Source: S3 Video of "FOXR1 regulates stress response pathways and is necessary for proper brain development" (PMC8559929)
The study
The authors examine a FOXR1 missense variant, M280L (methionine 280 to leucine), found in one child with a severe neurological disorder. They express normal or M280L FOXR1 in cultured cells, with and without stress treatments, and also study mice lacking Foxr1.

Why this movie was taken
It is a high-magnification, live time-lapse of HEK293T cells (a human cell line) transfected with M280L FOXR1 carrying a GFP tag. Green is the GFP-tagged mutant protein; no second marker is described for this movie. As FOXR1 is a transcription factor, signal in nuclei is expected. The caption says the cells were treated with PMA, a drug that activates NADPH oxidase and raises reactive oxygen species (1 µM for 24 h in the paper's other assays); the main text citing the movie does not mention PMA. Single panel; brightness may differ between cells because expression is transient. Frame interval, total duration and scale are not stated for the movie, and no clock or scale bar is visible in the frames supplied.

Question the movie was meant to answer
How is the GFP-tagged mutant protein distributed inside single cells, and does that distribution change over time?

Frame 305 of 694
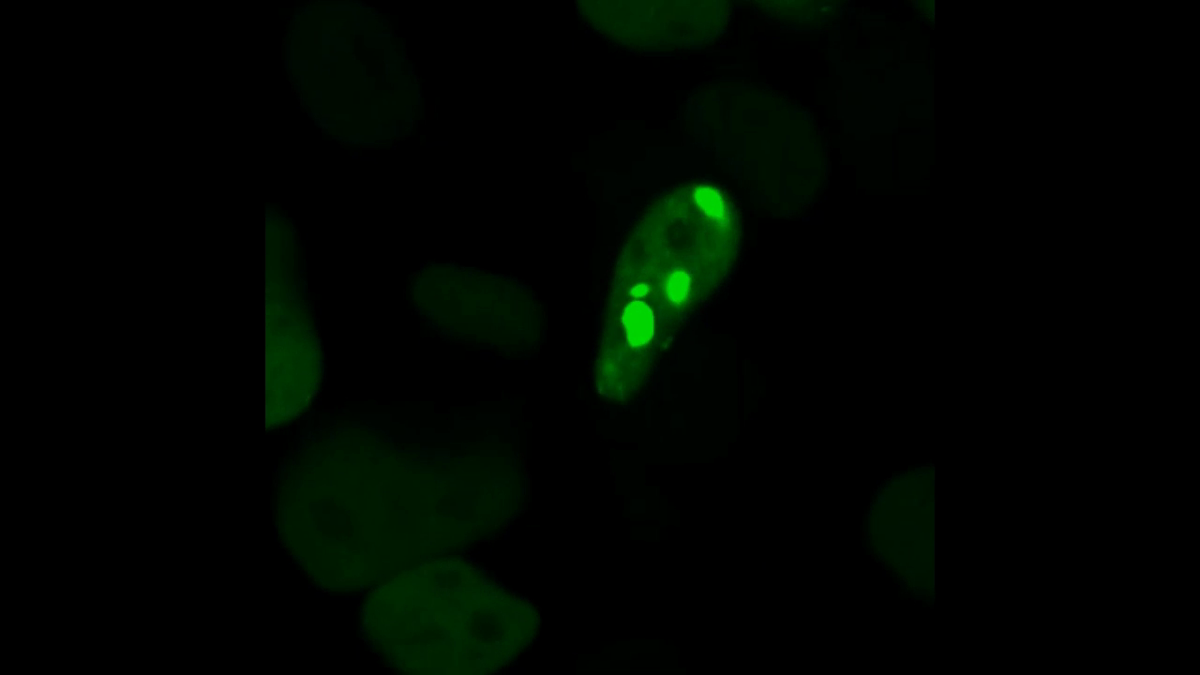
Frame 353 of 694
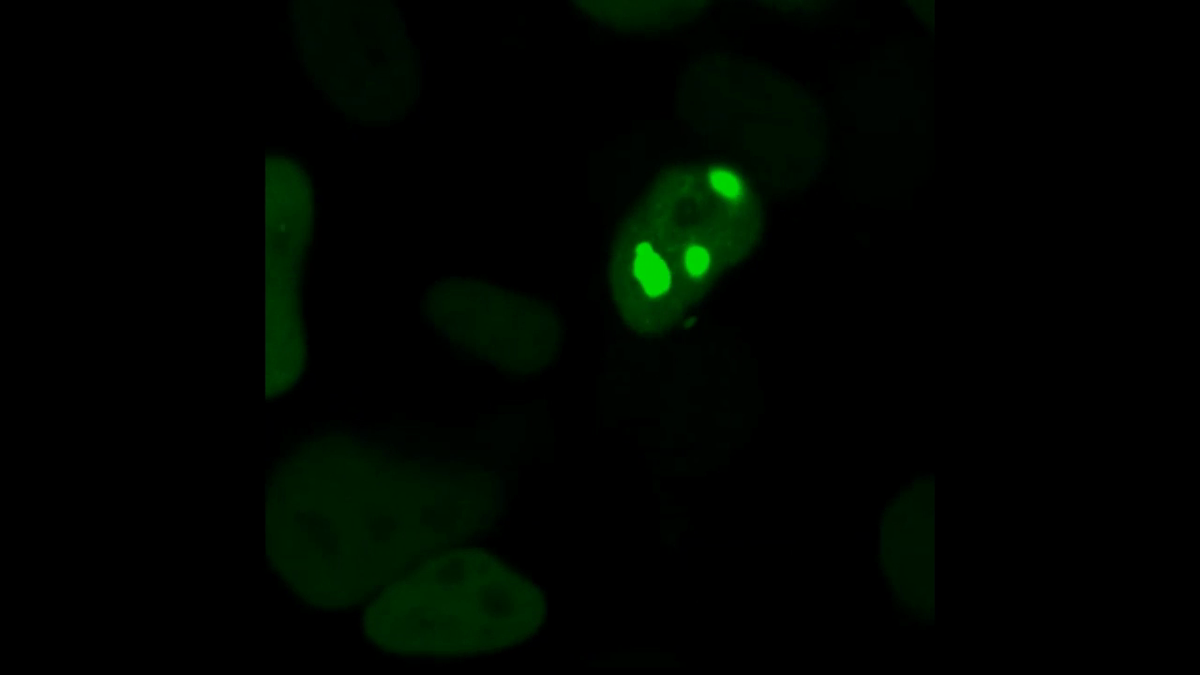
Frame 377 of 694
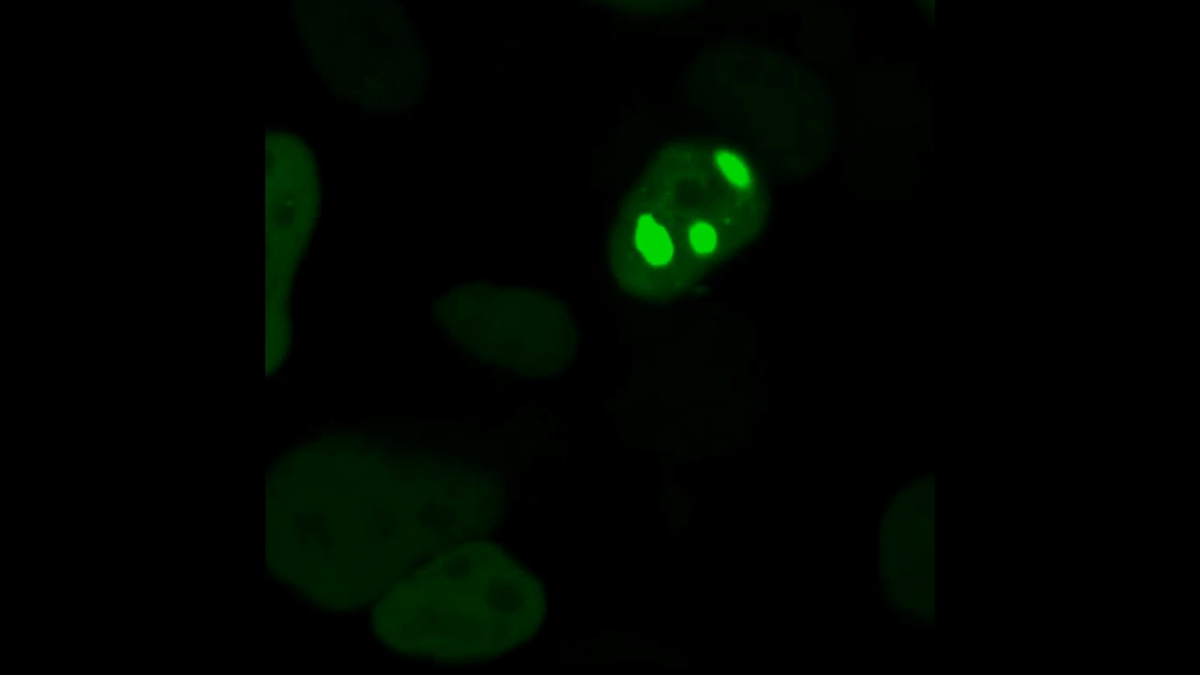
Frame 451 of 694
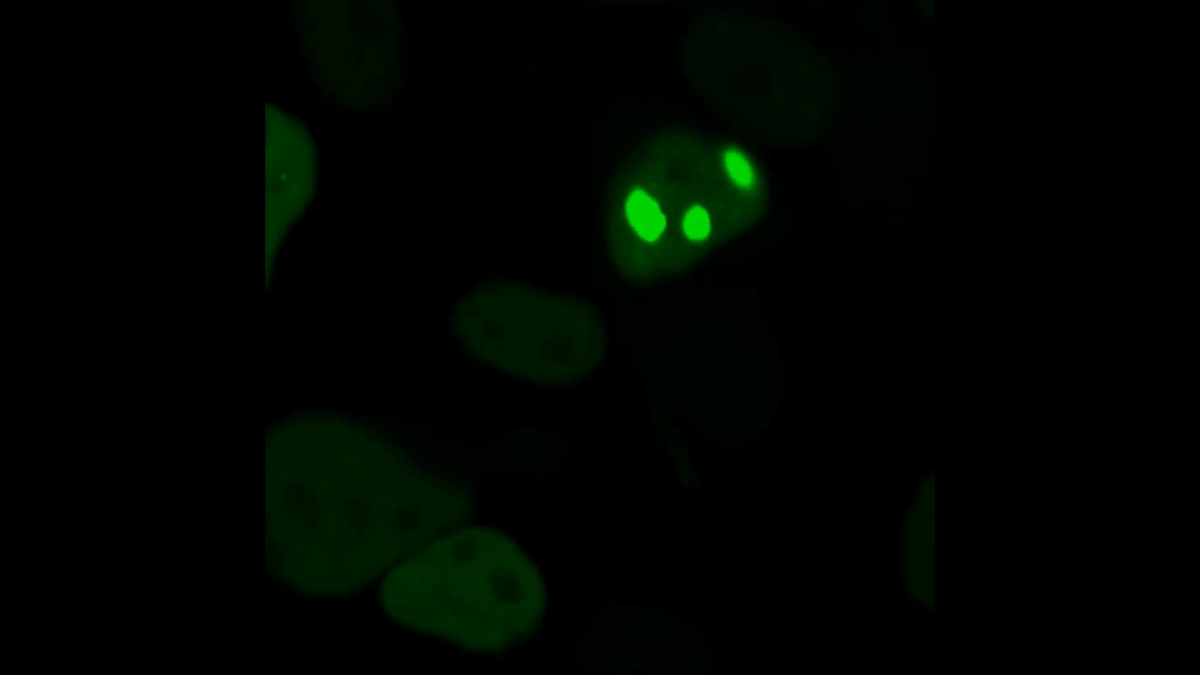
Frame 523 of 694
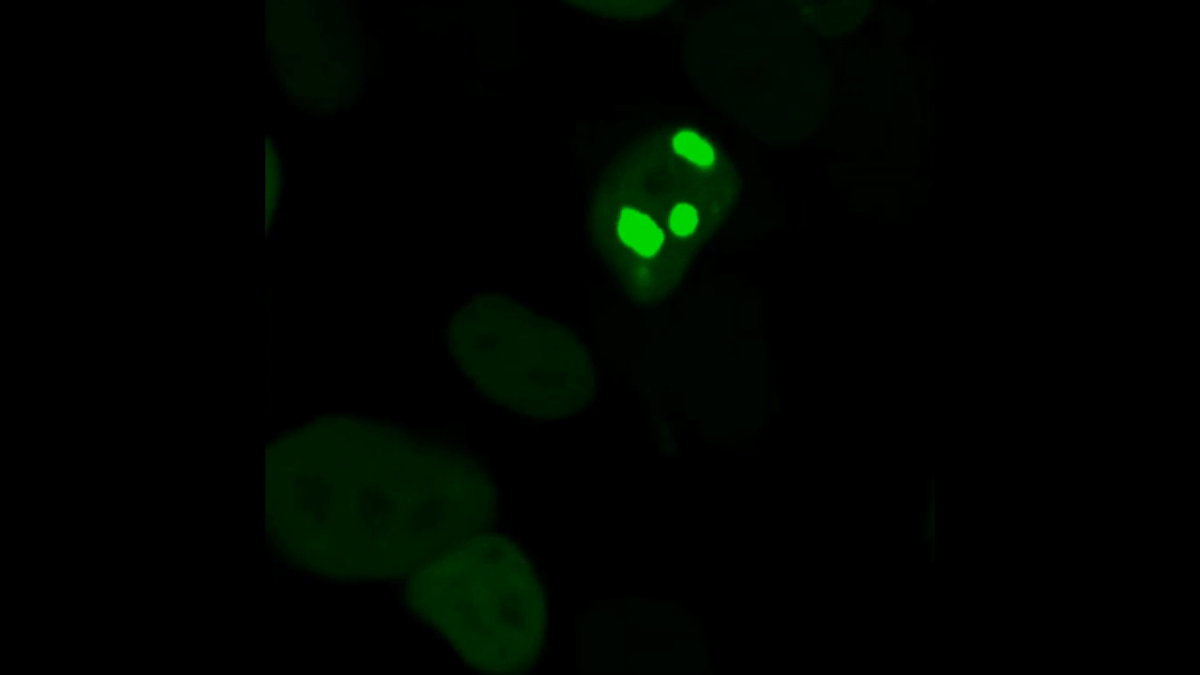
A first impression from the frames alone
Soluble mutant is depleted while the nucleus compacts and the bodies persist or enlarge. Seen: the nucleoplasm between the bodies dims progressively (compare 305, 353, 451, 691), although the nucleus gets smaller, which alone should concentrate a soluble protein. The bodies stay saturated and later look larger (451-571). My earlier notes put the fall at nearly half, with several faint nuclei holding steady, so general bleaching is a poor explanation. Established: a simple single-component condensate at equilibrium holds its dilute phase near a fixed concentration. A continued fall therefore points to a changing saturation concentration, ageing into a tighter solid, several components, or loss of soluble protein. Inference: the bodies may be an absorbing sink that lowers the pool free to bind DNA. The mismatch is that most of the fall comes before the bodies' area grows.

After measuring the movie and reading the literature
Mutant protein dims around growing nuclear clumps
In one cell nucleus with large clumps of a mutant gene-control protein, the dissolved protein around the clumps fell by about half in roughly 50 minutes; 6 of 7 measurable clump-bearing neighbours in the same recording also dimmed, against 2 of 7 similarly bright neighbours with few or no clumps, but whether the clumps absorbed the lost protein was not tested.

What could not be tested comes first. The bodies are clipped, imaging is single-plane, and there is no wild-type, untreated or proteasome-blocked live movie, so the destination of the lost protein is unknown. S1, the only independent movie, is too saturated to measure.

The dimming is real in the one nucleus reported. Measured away from the bodies, its nucleoplasm falls from 60 to 32 grey levels between file frames 281 and 691, about 50 minutes, while projected nuclear area shrinks 17% (timing inferred from Fig 7C). The first reader was right that most of the fall precedes body growth: by frame 451 about 64% of it had happened, with body area up only 6% and near-clipped area up 16%. Later the bodies clearly enlarge. A proxy for hidden body brightness is flat or falling in two of three bodies during the early fall, which counts against simple capture.

S3 is an enlarged piece of S2, so S2 offers more cells but not a second experiment. Over the same minutes, 7 of 8 usable body-bearing nuclei dim, the focal one included, against 2 of 7 comparably bright nuclei with few or no bodies, or 5 of 18 when faint ones are added. Bleaching and display scaling therefore explain little. The focal nucleus stays near 90 while foci appear, then decays; two others brighten while diffuse, gain bodies, then dim; another settles near 46-50 with constant area and sharpness.

Several nuclei disagree. #58 has bodies and does not dim, #4 dims only modestly, #37 first rises, and #25 and #63 partly recover. #43 and #45 dim by about 30% without body growth. Loss of soluble protein can thus occur without growing bodies, and M280L is known to be degraded by the proteasome.

The simplest reading, at about 55%, is late-nucleated aggregation relaxing from supersaturation. A steady fall does not demand ageing bodies or a shifting solubility, since a system short of equilibrium also shows it. Degradation or reduced synthesis is the main rival, at about 30%, followed by rounding or focus: edge sharpness falls, and an earlier shape change moved the same measurement by 15-20%.

The paper reports that these bodies move and fuse and shows this nucleus in Fig 7C, but I found no mention or plot of nucleoplasmic dimming in the passages and figures opened. The nearest known result is depletion of free nuclear TDP-43 by mutant assemblies in live HEK293T cells; growth at the expense of the dispersed phase is also established. What remains new is one more protein showing a familiar pattern, with its cause unproven. Unclipped 3D imaging with and without proteasome inhibitor would decide between capture and degradation.

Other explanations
(1) Loss of soluble protein by degradation, reduced synthesis or dilution, bodies being bystanders: about 30%. For: M280L is proteasome-sensitive; #43 loses small puncta and dims by a third with a sharp edge, and #45 dims 30% with no body; the early fall outpaces visible body growth. Against: 5 of 7 comparably bright nuclei without substantial bodies hold or rise over t28-46. (2) Focus, tilt or rounding: about 12%. For: single plane, edge sharpness falls, area shrinks, earlier 15-20% swing; late parts of #10 and #35 also coincide with shrinking profiles. Against: #30 falls at constant area and sharpness. (3) Bleaching or display rescaling: about 3%. Against: neighbours of equal brightness are steady or rise in the same images. (4) Ageing bodies or shifting, multi-component saturation in addition to capture: untested.

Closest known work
Nearest: PMC10023653 (opened in passages): in live HEK293T cells aggregation-prone TDP-43 mutants progressively decrease free nuclear TDP-43 by sequestration. Same: nuclear, live HEK293T, shrinking free pool. Differs: another protein, and the endogenous normal protein is the one depleted, with mobility and solubility tests. What is left as new: only that a FOXR1 M280L-GFP nucleus shows such dimming, without proof of sequestration. PMC6361590 (opened in passages): supersaturation, clusters growing at the expense of the dispersed phase in mammalian cells; differs in protein and in using cluster-size statistics. PMC8368079 (opened in passages): huntingtin inclusions in yeast need a threshold and not all cells above it nucleate; there cytoplasmic intensity stayed fairly constant. PMC3386994 (opened in passages): most cytosolic HttQ103 is sequestered once an inclusion exists. PMC3011017 (opened in passages): mobile soluble polyQ against immobile inclusions. One search for FOXR1 M280L aggregates returned no other paper on them.

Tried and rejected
Field-wide bleaching: rejected by steady or rising neighbours. S2 as an independent replicate: rejected. S2 body areas as growth measures: rejected on re-checking, threshold scaled with nucleoplasm; fixed counts used instead. One nucleation threshold or common final level: rejected. Mass balance: not possible, bodies clipped. S1: not measurable. Selection: nuclei of starting brightness about 38 or more tracked over at least 14 of images 28-46. #12 (0.30) dropped for focus or linking failure although it agrees with the reading; #16 and #35 kept but lose focus later; without them 5 of 6 body-bearing nuclei dim, focal included. Of the two dimming comparison nuclei, #6 leaves the plane and #43 carried small puncta at the start. #4 and #27, counted as holding, gain small foci by the end, and #27 fluctuates. Faint body-free nuclei #22, #31 and #42 also dimmed (0.62-0.79), some with shrinking profiles.

